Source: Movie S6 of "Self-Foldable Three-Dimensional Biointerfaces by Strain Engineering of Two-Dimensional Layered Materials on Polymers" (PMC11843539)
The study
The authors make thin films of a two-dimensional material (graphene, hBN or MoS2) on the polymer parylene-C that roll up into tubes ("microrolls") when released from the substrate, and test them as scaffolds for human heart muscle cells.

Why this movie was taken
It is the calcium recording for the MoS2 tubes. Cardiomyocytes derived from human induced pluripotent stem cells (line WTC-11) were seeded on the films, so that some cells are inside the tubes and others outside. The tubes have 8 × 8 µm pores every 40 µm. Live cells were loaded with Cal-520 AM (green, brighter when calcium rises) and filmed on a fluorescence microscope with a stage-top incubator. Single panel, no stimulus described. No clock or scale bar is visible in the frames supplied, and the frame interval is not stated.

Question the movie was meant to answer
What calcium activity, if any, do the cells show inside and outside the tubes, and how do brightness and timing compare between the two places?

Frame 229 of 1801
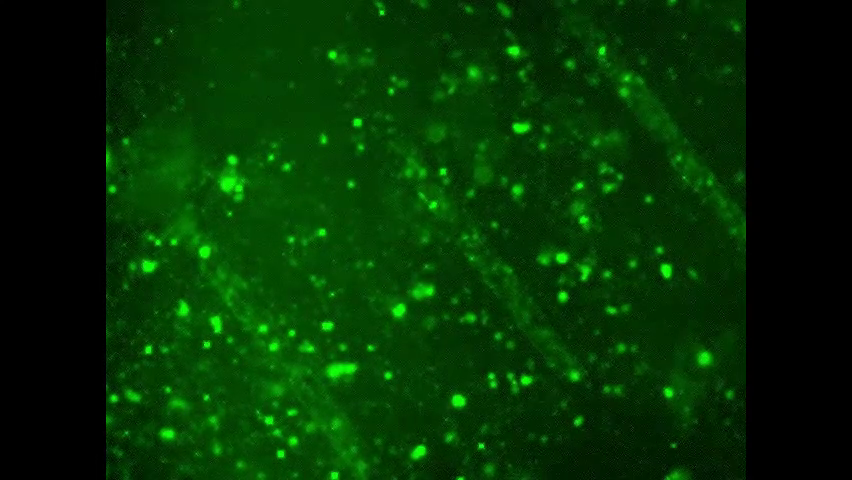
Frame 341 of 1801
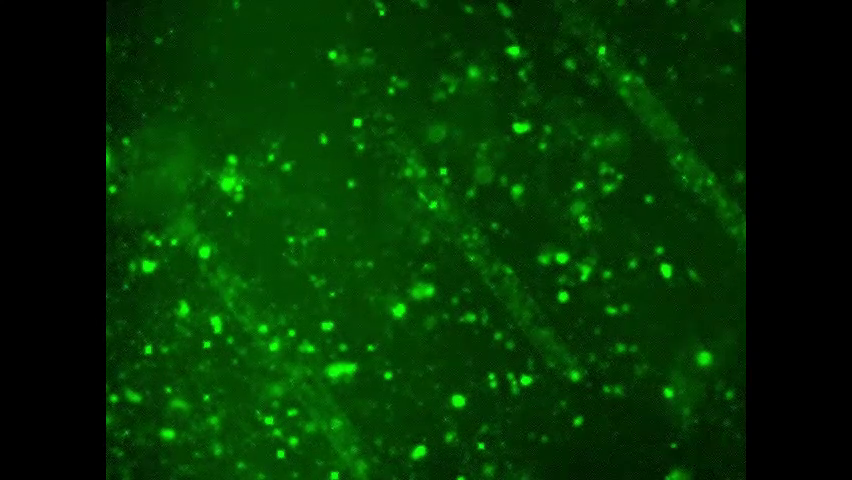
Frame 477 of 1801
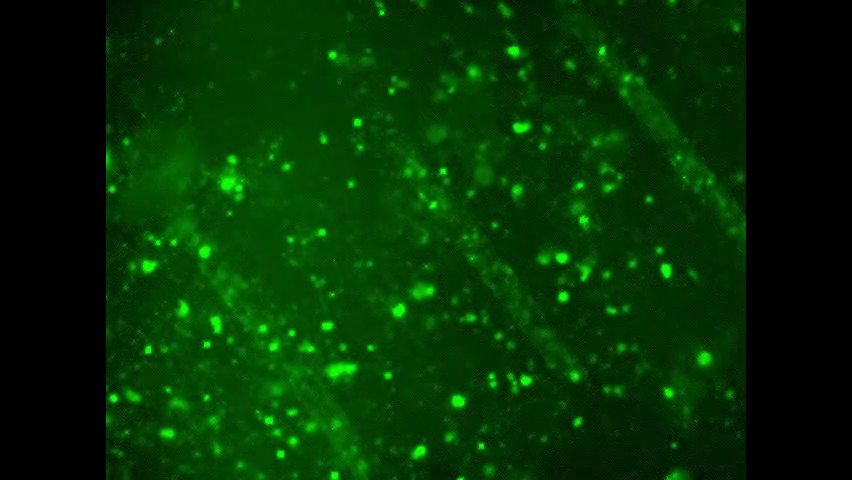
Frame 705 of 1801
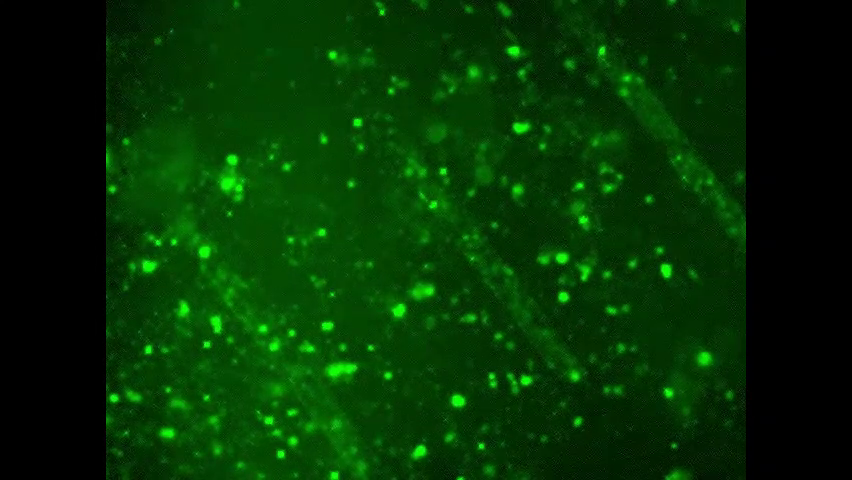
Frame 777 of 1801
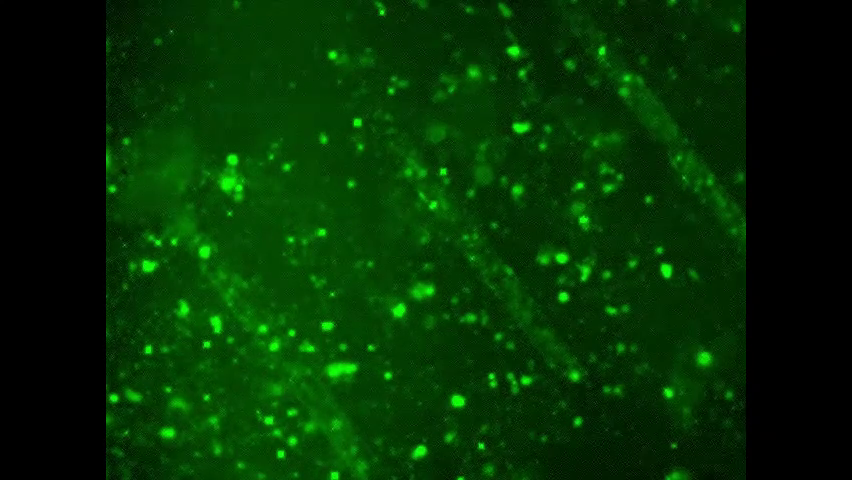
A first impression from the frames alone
Slow calcium elevations come in pairs that repeat about every 700 frames. Seen (notes' trace): steep rises near frames 153, 317, 853, 1017 and 1569. The notes treat them as irregular slow swings. Their spacing is 164, 536, 164 and 552 frames, so they form doublets, with first members 700 and 716 frames apart and the two complete doublets 700 frames apart. Each rise takes tens of frames and each fall can exceed 100, far slower than the regular beater. Inference: a slow oscillator with two releases per cycle, perhaps IP3-receptor or store-driven in a non-myocyte (fibroblast-like) cell, or two cells in one cluster with a fixed delay. Five events are few, so chance is possible. If the pattern is real, a sixth rise is expected near frame 1733; the notes do not report one or exclude it.

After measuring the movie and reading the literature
Slow, irregular calcium pulses mistaken for pairs
One bright clump of cells outside the tubes shows about thirteen slow, irregular calcium rises in about a minute; the supposed pairs are mostly the rises that follow its longest pauses, and the predicted sixth rise did not come.

What cannot be tested comes first: this movie carries no cell-type marker, drug or contraction record for this body, so cell identity and release mechanism stay open.

The bright body beside the lower end of the middle roll does show calcium activity. All five listed rises are present, 23 to 31 grey levels high against noise of 1.7. Background and neighbours stay flat, the never-saturated rim shows the same trace, and the body moves less than two pixels, so focus, illumination and clipping do not explain it.

The pairing does not hold. I count thirteen rises, not five; automatic detection gives eleven or twelve at most settings. The missed ones, such as 429, 517 and 645 between the two doublets, are smaller because calcium had not fallen far. All four later listed rises follow the four longest of twelve pauses. Rise size follows pause length (r = 0.92), although this falls to about 0.65 if a threshold drops one small rise, and vanishes at the two harshest settings. The reader's own test fails: no setting of sixteen finds a rise near 1733. Halves of the body move together, which argues against two delayed cells.

One result speaks for a pattern. The first two 700-frame stretches match at 0.92, as a five-rise sequence, with single-body p of 0.0015 to 0.008. But the third stretch drifts, and across 63 irregular bodies in three movies just one reaches p≤0.01 and two reach 0.05, about what chance gives. I treat it as unproven.

Matching the paper's Area A beat to the same body here gives about 30 frames per second (inferred), so rises come every 4.5 s on average. Slow or irregular bodies occur in both other calcium movies, but the pause-rise link is not general: strong in 13 of 52 irregular bodies and in none of the 16 in hBN. The explanation is therefore for this body only.

The nearest paper opened, PMC8178324, reports mean beat intervals of 0.44 to 7.2 s in single human stem-cell cardiomyocytes; embryoid bodies beat at 0.24 Hz (PMC4710702). Slowness alone does not require a fibroblast-like cell, though 39% of the culture lacked alpha-actinin. The source paper does not plot this body; Fig. 4c and S6 show irregular areas, but no MoS2 area slower than about 2.7 s. Verdict: real activity, misread pattern, and most probably an ordinary kind of irregular beating.

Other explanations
1. Slow oscillator with two releases per cycle (first reader). For: 5 of 5 times are as stated. Against: 3 further rises between the first two doublets, 3 between the second and the last listed rise, and no onset near 1733 in 16 of 16 settings. 3%.
2. Two cells with a fixed delay. Against: halves each follow the whole at 0.977-0.990; blur limits this test. 4%.
3. Slow modulation (about 700 frames) of an underlying beat, with a long pause after about five rises. For: onsets after the deepest troughs at 153, 853, 1573 (700 and 720 apart); stretch correlation 0.92; single-body p 0.0015-0.008. Against: 2.6 cycles; five-rise timing repeats to within 24 frames only once, then drifts (+20, -40); 1 of 63 bodies at p≤0.01, no excess over chance; family-wise p about 0.1-0.4. 7%.
4. Non-myocyte store oscillation (concerns identity, not pairing). For: 38.8% of the culture was alpha-actinin-negative; slower than any MoS2 area plotted in the paper. Against: slowness alone is not diagnostic, since cardiomyocytes also beat this slowly. No test available. About 30%.
5. Focus, illumination or saturation artefact. Against: neighbours flat, unsaturated rim identical, ≤1.7 px motion. Below 2%.

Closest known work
Nearest: PMC8178324 (passages opened). Beat intervals of human ES-derived cardiomyocytes: 0.44-7.2 s in 125 single cells, 0.75-3.9 s in 27 clusters, with CVs. Same: slow, variable spontaneous beating; this body's mean of about 4.5 s is inside the single-cell range but outside the cluster range. Differs: motion rather than calcium, ES cells, no repeating sequence in the passages read.
PMC4710702 (opened): beating iPSC embryoid bodies at 0.24±0.06 Hz, near this body's 0.22 Hz; SD of interval used as a heterogeneity index. Differs: embryoid bodies, other line.
PMC3069979 (opened): L-type, ryanodine and IP3 release all contribute in iPSC-cardiomyocytes, so IP3 release would not imply a non-myocyte. Differs: rhythmic events in all 96 cells, which does not match this irregular body.
PMC6773847 (opened): beat-rate variability in hESC/hiPSC cardiomyocytes; cites Mandel 2012, which search did not find.
Left as new: only the possible five-rise repeat, seen in 1 body and not above chance across 63.

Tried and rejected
Skipped beats of a fixed clock: no unit interval fits (best residual 0.22; 0.25 expected by chance). Coupling to another body: best correlation elsewhere 0.33. Long-short alternation: no clear lag-one correlation (-0.19, on a list that included the shoulders). The exact pattern named by the first reader is rare in shuffles (0.0004), but was defined after seeing it; a looser alternation occurs in 15%. Phase-randomised null at lags 680-720 gave p<0.0005, against my reading, but that window was chosen after the fact. Pause-rise link as a general rule: rejected, r≥0.7 in 13 of 52 bodies. Positive control: the lag score finds regular beaters (0.74 for (624,92), 0.93 for an hBN body), though some regular ones score only about 0.3, so it is not fully sensitive. Lags above 1000 frames cannot be tested in an 1801-frame movie.

